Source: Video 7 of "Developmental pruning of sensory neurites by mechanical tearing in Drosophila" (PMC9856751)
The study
Class IV dendritic arborization (c4da) neurons lie next to the epidermis and lose their larval dendrites during metamorphosis. The authors film them in living early pupae and ask how the dendrites are detached and whether movements of the surrounding tissue play a part.

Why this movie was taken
It follows one c4da neuron in an animal whose CCAP neurons were killed by expressing the cell death gene hid (UAS-hid under CCAP-GAL4). CCAP neurons are peptidergic neurons already known to be needed for pupal ecdysis, a process with strong abdominal contractions. Control animals were filmed similarly. The c4da neuron carries the membrane marker ppk-CD4::tdtomato, shown dark on a light background. Single panel. The red line is the tracked path of the cell body; the magenta circle appears to mark its current position. Spinning disk imaging, 5-min intervals, 25°C, from 0 to 10 h after puparium formation; printed clock 0 to 600 min. Focus was readjusted every 1-2 h. No scale bar is visible.

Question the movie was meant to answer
How does the position of the c4da neuron cell body change over time in an animal without CCAP neurons?

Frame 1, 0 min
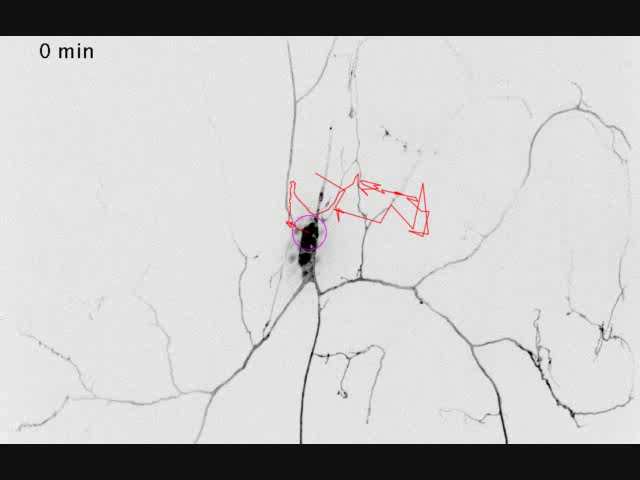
The class IV sensory neuron still carries a connected larval arbor at puparium formation. CD4::tdTomato outlines thick primary dendrites running unbroken from the cell body into branches spread along the epidermis. Finer branches are sparse, and a few beaded pieces lie near the soma without a clear link to it; these could be early fragmentation or branches partly out of focus.

In other work, ecdysone starts pruning by switching on a program inside the neuron: proximal dendrites lose microtubules and thin, then sever, and epidermal cells engulf the fragments while the axon survives. Because the dendrites adhere to the epidermis, contraction or tissue displacement could also pull on these weakened sites.

CCAP neurons release peptides that help drive the ecdysis motor program, with its abdominal contractions. Here hid has killed them, so the film asks how much the soma still moves without that drive. Soma position reports mainly movement of the body wall carrying it, since a differentiated sensory neuron is not expected to migrate.

The line drawn beside the soma already extends well beyond its present position at 0 min, so it is probably the precomputed path of the whole recording, and no movement has yet been seen. Refocusing could add small jumps. Without a control here, the effect of ablation cannot be judged from this movie alone.

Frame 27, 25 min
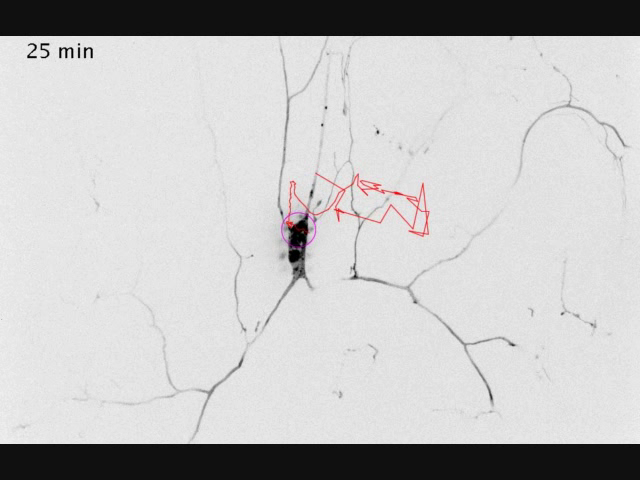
The body wall is shifting slightly and probably changing its depth or curvature, carrying the neuron with it. Over 25 min the soma is displaced a short way sideways, most of it after 15 min, and the dendrite branch points move the same way by somewhat less. That shared motion fits passive transport on the epidermis rather than migration, so some tissue movement persists without CCAP neurons; weak muscle activity or settling of the early pupa could cause it.

The apparent dendrite losses are not good evidence of pruning. The primary dendrite running away from the soma base vanished at 5 min, was intact again at 10 min, then faded from 20 min. A severed dendrite would not rejoin, so this tissue was most likely leaving the focal plane. The proximal gap now separating the soma from the other large dendrite is probably the same effect, since finer branches on that side fade too, but severing there cannot yet be excluded.

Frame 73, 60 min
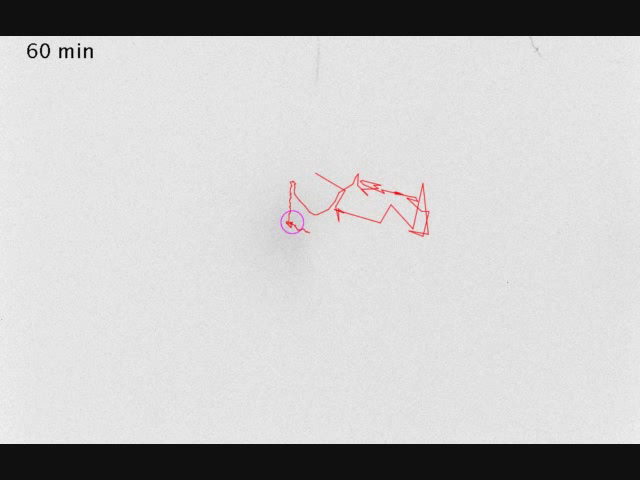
The body wall is moving in depth more than sideways, carrying the whole neuron out of the focal plane. The branches on the far side of the soma from the long paired processes fade first, by 30 min. One of that pair forks and is a dendrite; the other is straight and unbranched and is possibly the axon. The soma dims from 35 min and the straight process goes last, leaving a faint haze at the soma's place by 60 min. That orderly sweep fits a tilted or curved epidermis shifting steadily in depth, perhaps as the early pupa settles or changes shape, though stage drift could do the same.

It does not look like pruning or death: fragmenting dendrites would leave beads and clearance takes hours in other work, while the haze shows the soma's light is still there. The repeated spots at 40 min are probably defocused light through neighbouring pinholes, not a fragmenting soma.

Lateral displacement stays small, with no abrupt contraction visible, but after 50 min the tracked position rests on haze and is unreliable. The proximal gap remains unresolved.

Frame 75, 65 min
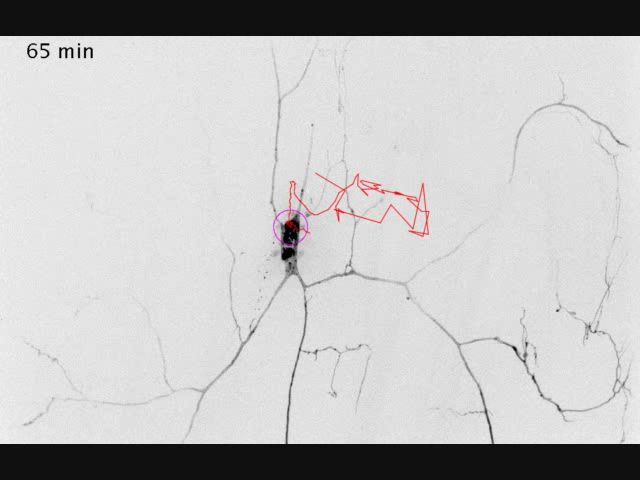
The class IV neuron is still alive and its major dendrites are still attached, so pruning has not yet severed them just over an hour after puparium formation. After a single 5-min step, CD4::tdTomato again outlines a bright soma with thick dendrites leaving its base without a break and side branches beyond them. A neuron could not rebuild such an arbor in that time, so refocusing almost certainly recovered it. This confirms that the earlier fading was a change in depth, and it settles the proximal gap as a focus effect rather than a cut.

Some fine side branches are kinked and beaded, and a row of small puncta lies beside the soma. These could be early local breakdown, or branches only partly in the plane.

The soma is back close to where it was last tracked, so the body wall has carried it only slightly sideways in the first hour. The long excursions of the plotted path must come later. The paler band across the saturated soma is unexplained.

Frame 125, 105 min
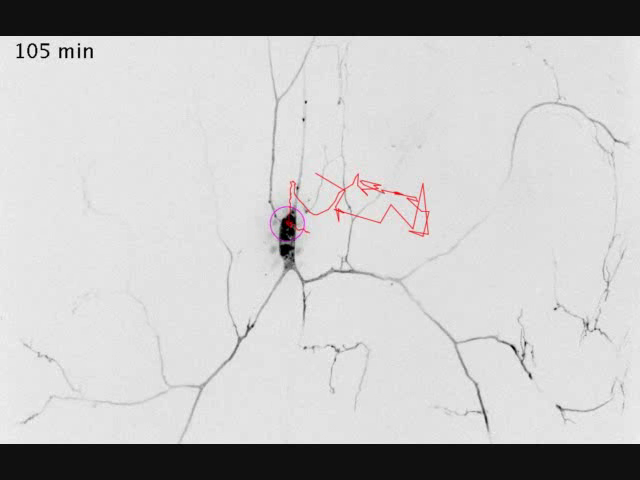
The epidermis still carries the class IV neuron only slightly and smoothly. By 105 min the soma and the main dendrite branch points have crept a short way together, mostly toward the long paired dendrites. This is passive transport again, with no jump suggesting a strong contraction.

The dark primary process leaving the soma base is lost progressively from its far end: it weakens there at 90 min, is nearly gone beyond its beaded side branch by 100 min, and is a tapering stub at 105 min. The side branch stays in place without visible connection. A gap also opens in a looping distal dendrite.

Local severing is possible, but depth change is more likely. This process has disappeared and returned before, a very faint trace remains beyond the stub, and thin branches on the opposite side of the arbor become clearer, as expected if the body wall is tilting through focus. The puncta beside the soma also mostly fade, which may be the same effect. The other main dendrites remain attached.

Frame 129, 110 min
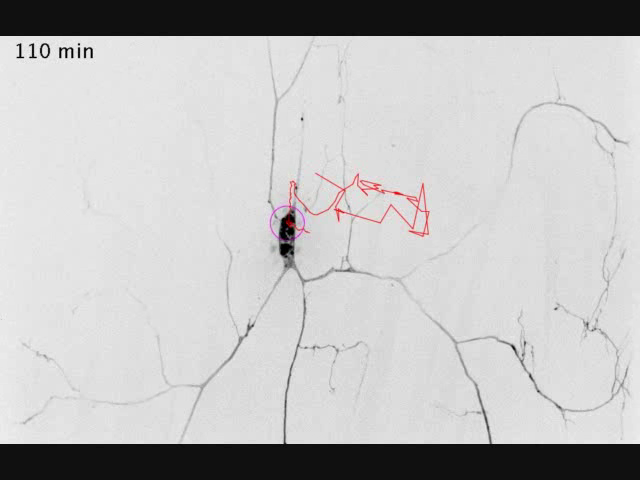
At nearly two hours after puparium formation, the class IV neuron still has its main dendrites in one piece. The primary process that had shrunk to a stub now runs unbroken from the soma base past its side branch, which visibly joins it, and the gap in the looping distal dendrite has also closed. Cut dendrites would not rejoin at two separate sites within 5 min, so the body wall had carried these stretches out of focus and refocusing probably recovered them. This rules out the local severing left open at 105 min.

The side branch keeps some small swellings but looks smoother and less dark, so its beading is weak evidence of breakdown. Any ecdysone-driven weakening has not yet produced a visible cut in the main dendrites; in other work severing usually comes hours later.

The soma and main branch points barely move, so no strong contraction displaces the epidermis across this step.

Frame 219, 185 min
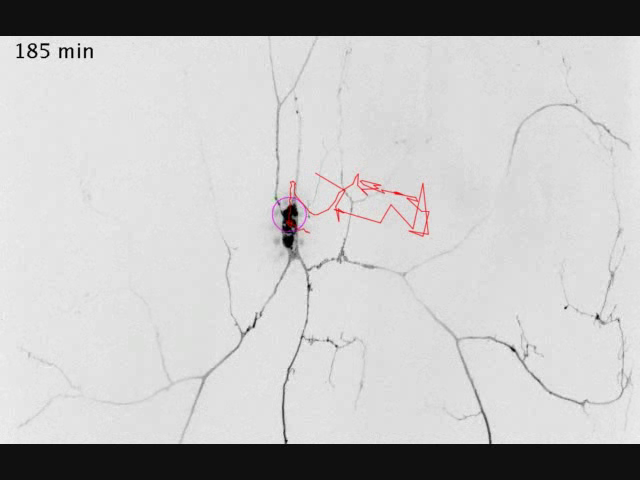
The class IV neuron is starting to remodel its proximal dendrites, while the body wall carries it slowly and smoothly. CD4::tdTomato first shows a small swelling on the primary dendrite below the soma base at 120 min. From about 145 min, the neighbouring primary dendrites and branch points become lumpy and short spikes appear, most clearly at 185 min. Because this builds over successive frames while these dendrites stay in view, it is better evidence of real change than the earlier fading. In other work, cytoskeletal loss and local thinning precede severing, so this may be an early step, but the main dendrites remain continuous.

The soma and nearby branch points creep toward the long paired dendrites, mostly after 145 min, while the fork of those dendrites barely moves. The tissue between is therefore probably shortening, or tilting, rather than the neuron migrating. Slackening could contribute to the uneven outlines. No abrupt displacement is visible.

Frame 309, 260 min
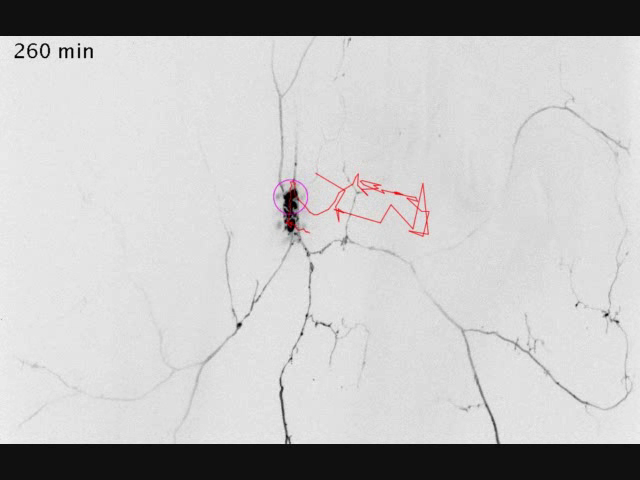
The body wall keeps carrying the neuron smoothly toward the long paired dendrites, with no abrupt jump to suggest a strong contraction. The drift is somewhat faster after 245 min. The fork of those dendrites and the distant branch points now move the same way, but less than the soma, so much of the motion is shared tissue transport, with local shortening or tilting continuing between soma and fork.

Meanwhile, the proximal dendrites become more uneven. The broad base where the primaries leave the soma narrows and looks beaded by 260 min, swellings persist on the neighbouring primary, and a slender spike stands out along another. This supports progressive remodelling, probably the cytoskeletal weakening known from other work to precede severing, although changing focus may exaggerate the thinning at the base.

The connection to the looping distal dendrite fades gradually, but the nearby primary also dims, so depth change is more likely than a cut. No clear severing of a main dendrite is visible.

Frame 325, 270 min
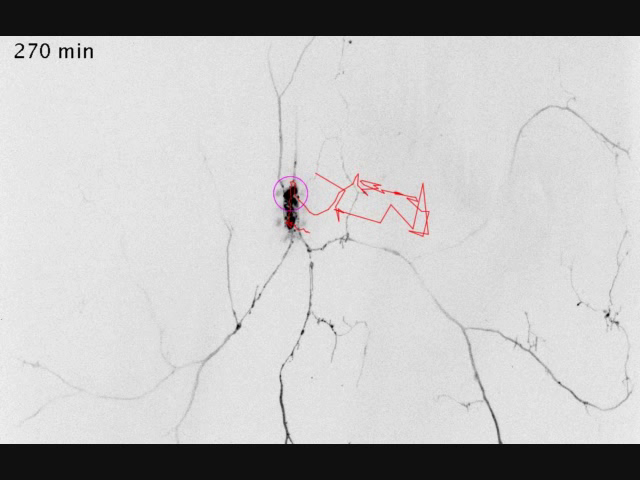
The class IV neuron is thinning one primary dendrite close to the soma, making this the best candidate so far for a future severing site. Just beyond the proximal branch point, the stretch leading to a swelling pales and narrows from 265 min and is a faint neck by 270 min, while dendrite on both sides stays sharp. That local loss is harder to explain by focus than earlier fading, and probably reflects the cytoskeletal weakening described in other work, though slight stretching could contribute. A faint link seems to remain, so I would not call it cut. Beyond the swelling, the dendrite looks pale-centred with two dark edges, perhaps a flattened tube outlined by the membrane marker.

The faint connection to the looping distal dendrite is traceable again, supporting depth change over severing there.

The body wall still carries the soma and its nearby branch point slightly toward the long paired dendrites, whose fork barely moves, so gentle shortening or tilting continues without an abrupt contraction.

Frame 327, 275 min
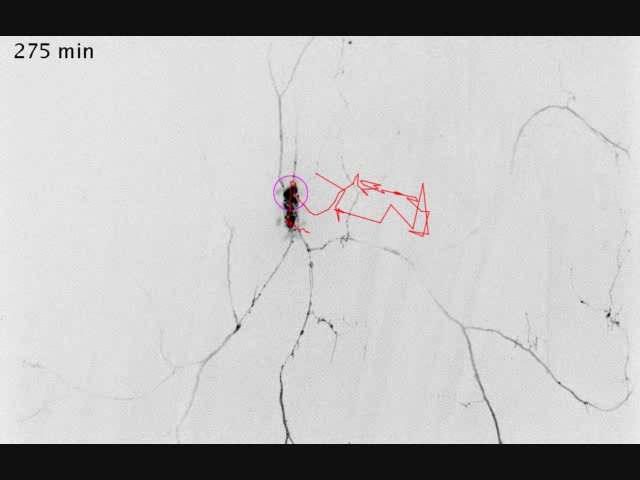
The class IV neuron shows no new severing over these 5 min, and the body wall carries it almost nowhere: the soma creeps very slightly further toward the long paired dendrites. The thinned neck beyond the proximal branch point remains a faint, dotted link to the swelling. Its persistence supports real local weakening, but it has not visibly parted. The pale-centred stretch beyond the swelling also persists, so it is not a one-frame artefact.

The thinnest terminals of the side branch, the fine loop beside the soma and the connection toward the looping distal dendrite all fade or break up at once, while thick dendrites keep their course. Simultaneous loss at such scattered sites, with faint detail dropping out across the whole image, is more likely reduced image quality or a small depth change than coordinated pruning. Real loss of terminal twigs would need to persist in later frames.

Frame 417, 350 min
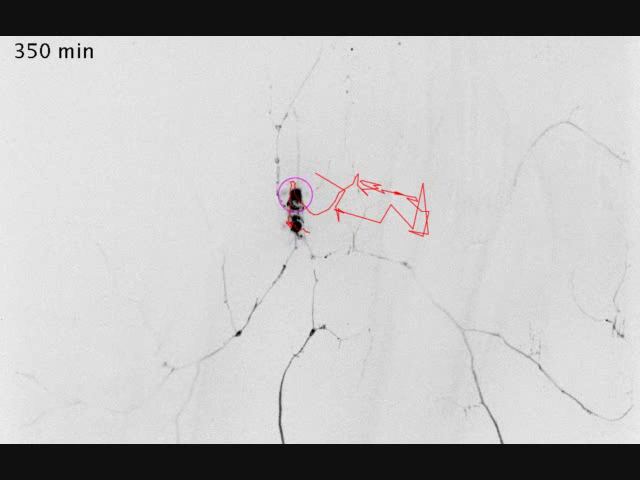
The proximal dendrites are being thinned as the body wall reverses direction. Until about 300-310 min the epidermis carries the soma further toward the long paired dendrites. It then turns back smoothly, fastest after 325 min, leaving the soma near its 275 min position. The fork of the paired dendrites moves much closer to the soma, while the side-branch junction on the opposite primary moves away. The tissue is therefore probably deforming, shortening on one side and stretching on the other, without an abrupt contraction.

That stretched primary becomes a fine thread from 325 min, and by 350 min a gap lies just beyond the proximal branch point, at the earlier neck. The distal shaft stays thick and sharp, which favours local breakdown, with tension perhaps contributing. Severing is likely but unconfirmed, since the neck looked continuous again at 285-310 min. The left paired dendrite, on the shortening side, thins into beads, so pulling cannot explain all the remodelling. The side branch also loses much of its beaded detail.

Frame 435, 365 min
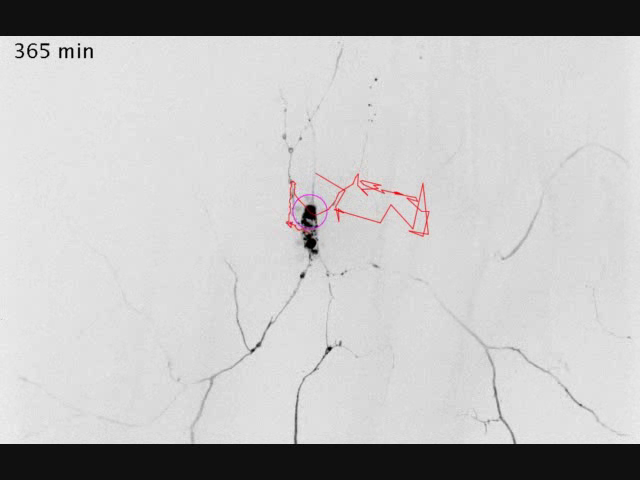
The body wall now carries the class IV neuron mostly as one sheet, continuing its smooth drift away from the paired dendrites and increasingly sideways. The soma, the side-branch junction and the branch point on the neighbouring primary shift by nearly equal amounts at each 5-min step, so the stretch between soma and side-branch junction has stopped growing. The fork of the paired dendrites still closes slightly on the soma, so some shortening persists there. With CCAP neurons gone, this steady creep is probably slow tissue rearrangement rather than ecdysis contractions.

The gap beyond the proximal branch point persists through every frame, with sharp dendrite on both sides. This strengthens the case for severing, but the gap narrows rather than widens and its ends stay aligned, so a very thin membrane link cannot be excluded. Tension is not visibly pulling the ends apart.

The other primary beside it remains attached, with a darker swelling near the soma. Branches on one side sharpen while those opposite fade, probably from tilting through focus.

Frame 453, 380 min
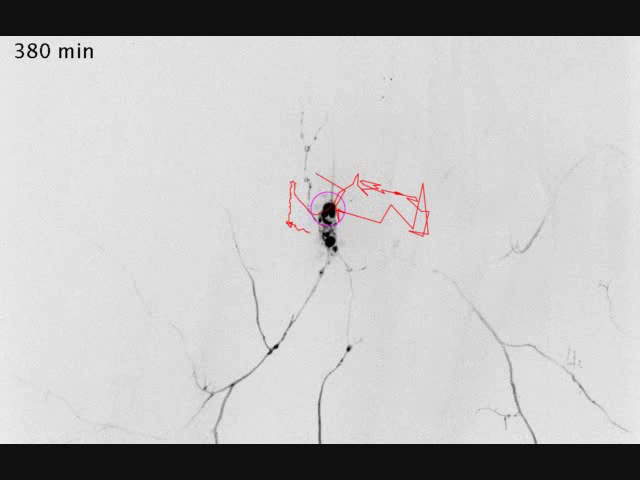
The body wall keeps carrying the class IV neuron as one sheet, and the drift accelerates. The soma moves only slightly until 375 min, continuing away from the paired dendrites, then shifts further sideways in the last 5 min and edges back toward them. The paired fork, side-branch junction and distant branch points shift almost equally, so local deformation has largely stopped. This step is larger than its neighbours but modest; brief contractions between frames would be missed.

The severing I favoured earlier now looks less certain. The gap beyond the proximal branch point persists through 375 min, but at 380 min a faint, curved thread seems to bridge it. A very thin membrane link probably remains, and this dendrite is weakened rather than clearly cut.

The third primary, which arches toward the opposite branch, may now be separating too. It is a faint beaded thread along its whole arch through 375 min, but at 380 min only a short stub near the soma and the distal end can be traced. The stub and the neighbouring thread stay visible, so local breakdown is plausible, although tilting through focus could hide so thin a stretch.

The left paired dendrite carries pale-centred swellings joined by thin stretches, consistent with progressive remodelling.

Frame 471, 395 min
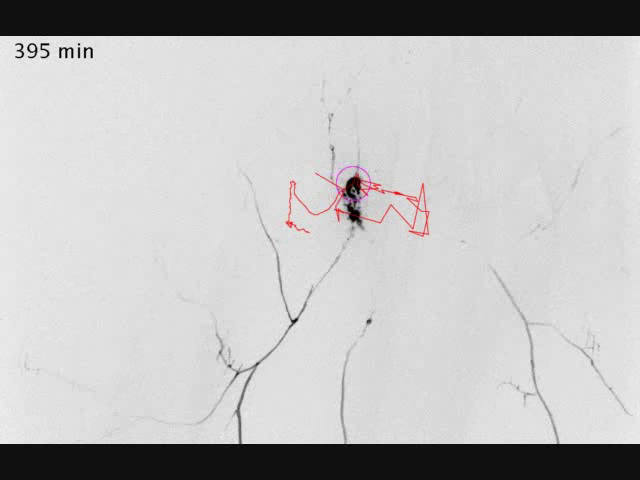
The body wall reverses and carries the class IV neuron back toward the paired dendrites while continuing sideways, and it speeds up. The soma shifts by small steps to 390 min, then roughly twice as far in the last 5 min. The paired fork, side-branch junction and distant branch points travel almost the same distance, so the epidermis is moving nearly as one sheet. Without CCAP neurons, some body-wall movement clearly persists. Other muscle activity or pupal shape change could drive it, but 5-min sampling cannot separate a fast twitch from a creep.

The thread across the weakened neck fades at 385 min and is lost by 390 min, leaving the swollen tip of the distal shaft apparently isolated. The nearby side twig and the base of the neighbouring primary fade with it, while distant branches sharpen, so tilting through focus probably contributes and severing remains unproven. The distance from soma to swelling barely changes, so there is no sign of tension pulling them apart.

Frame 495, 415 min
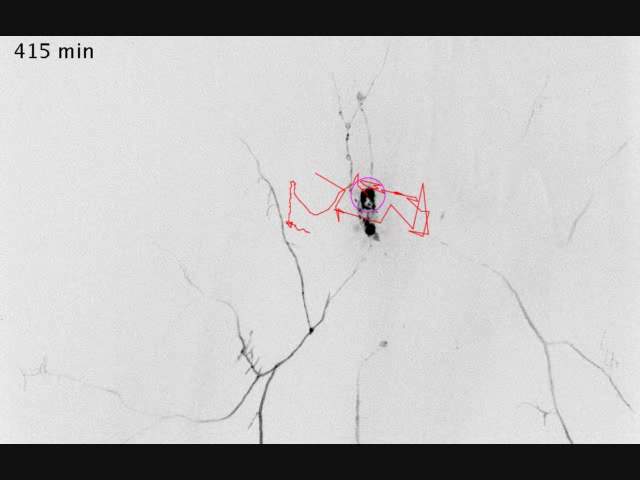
The detached-looking distal shaft now begins to withdraw from the soma, the best evidence so far that the weakened primary has been severed. Its swollen tip, where the old side branch joined, keeps a nearly constant distance from the soma until about 405 min and is several percent further away by 410-415 min. The branch junction on the neighbouring forked primary does not move away from the soma, and the opposite branch moves about as far as the soma does, so uniform stretching of the epidermis does not explain the widening, although some local turning could. By 415 min the tip is paler and bent while the shaft thins; depth change probably explains part of that fading. The gap widens only slightly, with no sign of violent tearing.

The body wall carries the neuron a little toward the paired dendrites until 405 min, then reverses and moves faster away from them and sideways. This back-and-forth suggests weak contractions or pupal shape change without CCAP neurons.

The forked primary becomes a faint, beaded thread at its soma end, and the proximal swelling rounds up, consistent with further remodelling. Simultaneous sharpening of the paired dendrites means tilt may exaggerate the thinning; that connection is not clearly cut.

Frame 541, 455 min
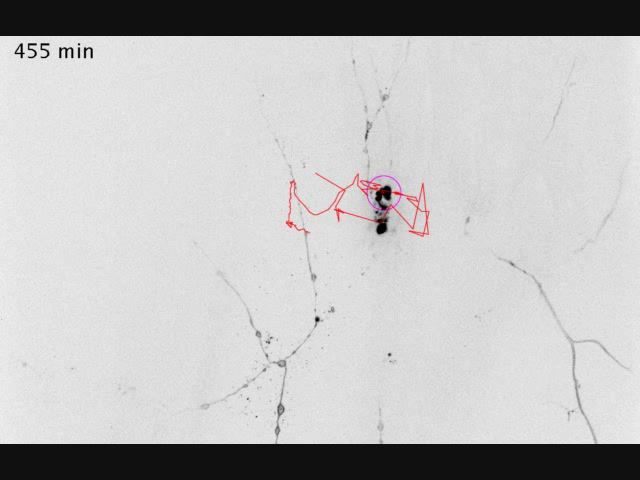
The class IV neuron's forked primary now breaks up, along with the branches beyond it. Its link to the soma becomes a row of dots by 425 min and is barely traceable at 455 min. Meanwhile, short spikes on the outer branches give way to scattered puncta from 425 to 435 min, and round swellings form along once-smooth dendrites. Defocus cannot make sharp new debris, so this is real degeneration, probably cytoskeletal collapse and membrane beading. Epidermal engulfment would be the expected next step but is not visible. Breakdown is not synchronous, because the opposite arbor stays mostly smooth.

The previously severed shaft loses its thin stretch, leaving a dark fragment and a faint remnant. That fragment, once the swollen tip, keeps receding: by 440 min it lies roughly a fifth further from the soma than at 400 min, then stops. The junction on the forked primary stays at nearly its old distance while its link becomes dotted, so strong local stretching does not appear necessary there.

The body wall swings sideways, back and out again, largely as one sheet, with its largest 5-min steps at about 425, 440 and 455 min. Without CCAP neurons, tissue movement is clearly not abolished.

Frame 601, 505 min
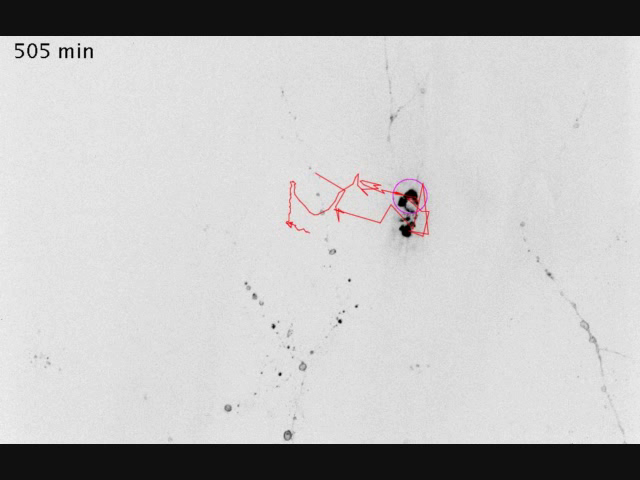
The class IV neuron's detached arbor beyond the forked primary now fragments in place. Swellings enlarge while the dendrite between them thins to threads by 470-480 min, and these links are mostly lost by 495-505 min. That leaves chains of round, hollow-looking pieces, probably membrane resealed into vesicles after cytoskeletal collapse. Small dense puncta also become more numerous; they may be compacted debris or debris taken up by epidermis, but uptake itself is not visible.

The branch opposite, mostly smooth at 455 min, breaks into beads at its soma-facing end from about 470 min, and the beading reaches its branch point by about 485 min, so degeneration has spread there with a delay. The paired dendrites also become thinner, with a swelling at their fork, but fading leaves their attachment to the soma uncertain. The soma persists.

The body wall carries the soma sideways between 460 and 470 min, partly back by 485 min, then out again. The debris follows almost equally and its pieces keep their spacing, which argues against local tearing as the cause of this fragmentation.

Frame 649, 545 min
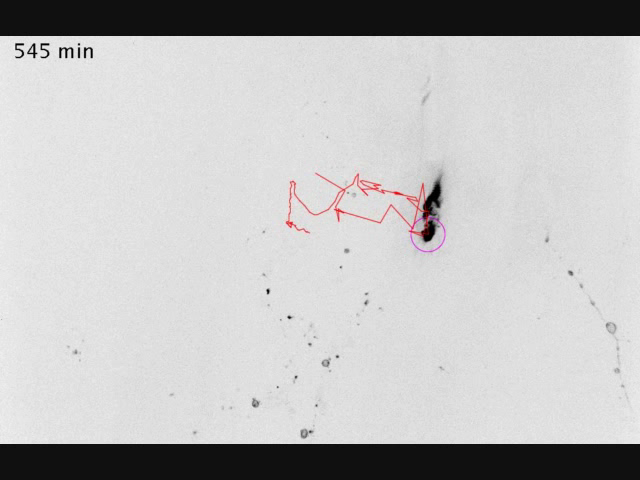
The epidermis carries the neuron and its debris sideways in a back-and-forth way, while the detached dendrites are reduced to smaller, denser pieces. Between 505 and 545 min the net drift is sideways, but the tissue retreats at 515-520 and again at 535-540 min. Vesicles on both degenerating arbors retreat with the soma each time, so these reversals are real tissue movement. The tracked position also drops between 530 and 535 min, but the debris does not follow: the marker moves from the upper dark lobe to the lower one, so that excursion is probably a tracking switch rather than a contraction.

On the arbor of the forked primary, a hollow vesicle shrinks and darkens by 535 min, another becomes compact by 545 min, and nearby puncta dwindle. This fits condensation and breakdown, perhaps after epidermal uptake, which remains unseen. Neighbouring swellings on the opposite branch appear to merge.

The paired processes fade to scattered traces, through degeneration or tilt. The soma region persists, but its upper lobe becomes a tapered streak by 545 min; remodelling, deformation and defocus remain possible.

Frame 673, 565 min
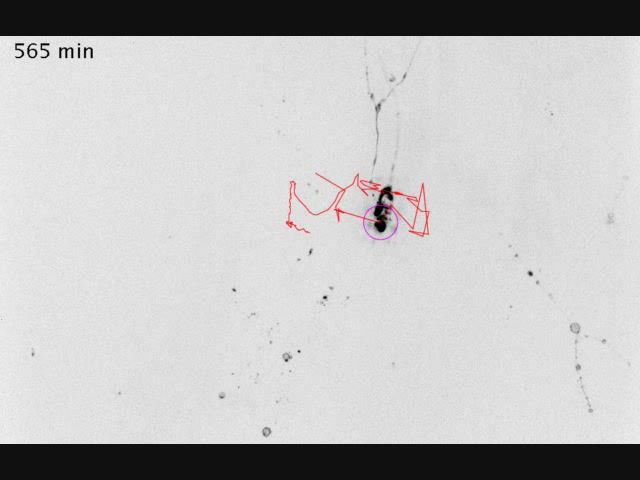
The body wall now makes a rapid back-and-forth movement much larger than the swings before it. At 550 min the soma jumps toward the paired processes, then largely returns by 555 min. Vesicles on both degenerating branches follow, so this excursion is not a tracking switch. They do not follow fully, however: the debris on the forked primary's side moves only about two-thirds as far as the soma and the opposite branch somewhat further, so the tissue between them is deformed. The soma and some fragments look drawn out along the line of motion at 550 min, perhaps because they moved during acquisition. Muscle contraction independent of CCAP neurons is possible, although a shift of the whole pupa could contribute.

A second, roughly half-sized excursion toward the paired processes follows at 560 min and is largely undone at 565 min, while everything also travels back sideways, fastest from 555 to 560 min. This time soma and debris move nearly equally.

The paired processes have survived: a fork and two thin, beaded shafts reappear from 560 min, so the preceding fade was mostly depth change. The left, forked shaft stops just short of the soma, leaving its attachment uncertain. The right one is straight and unbranched and could be the axon, which is spared by pruning in other work (PMC6438692).

The soma's tapered lobe resolves into a hooked loop, so the streak was temporary, from deformation, motion or defocus. The debris shows no clear new fragmentation.

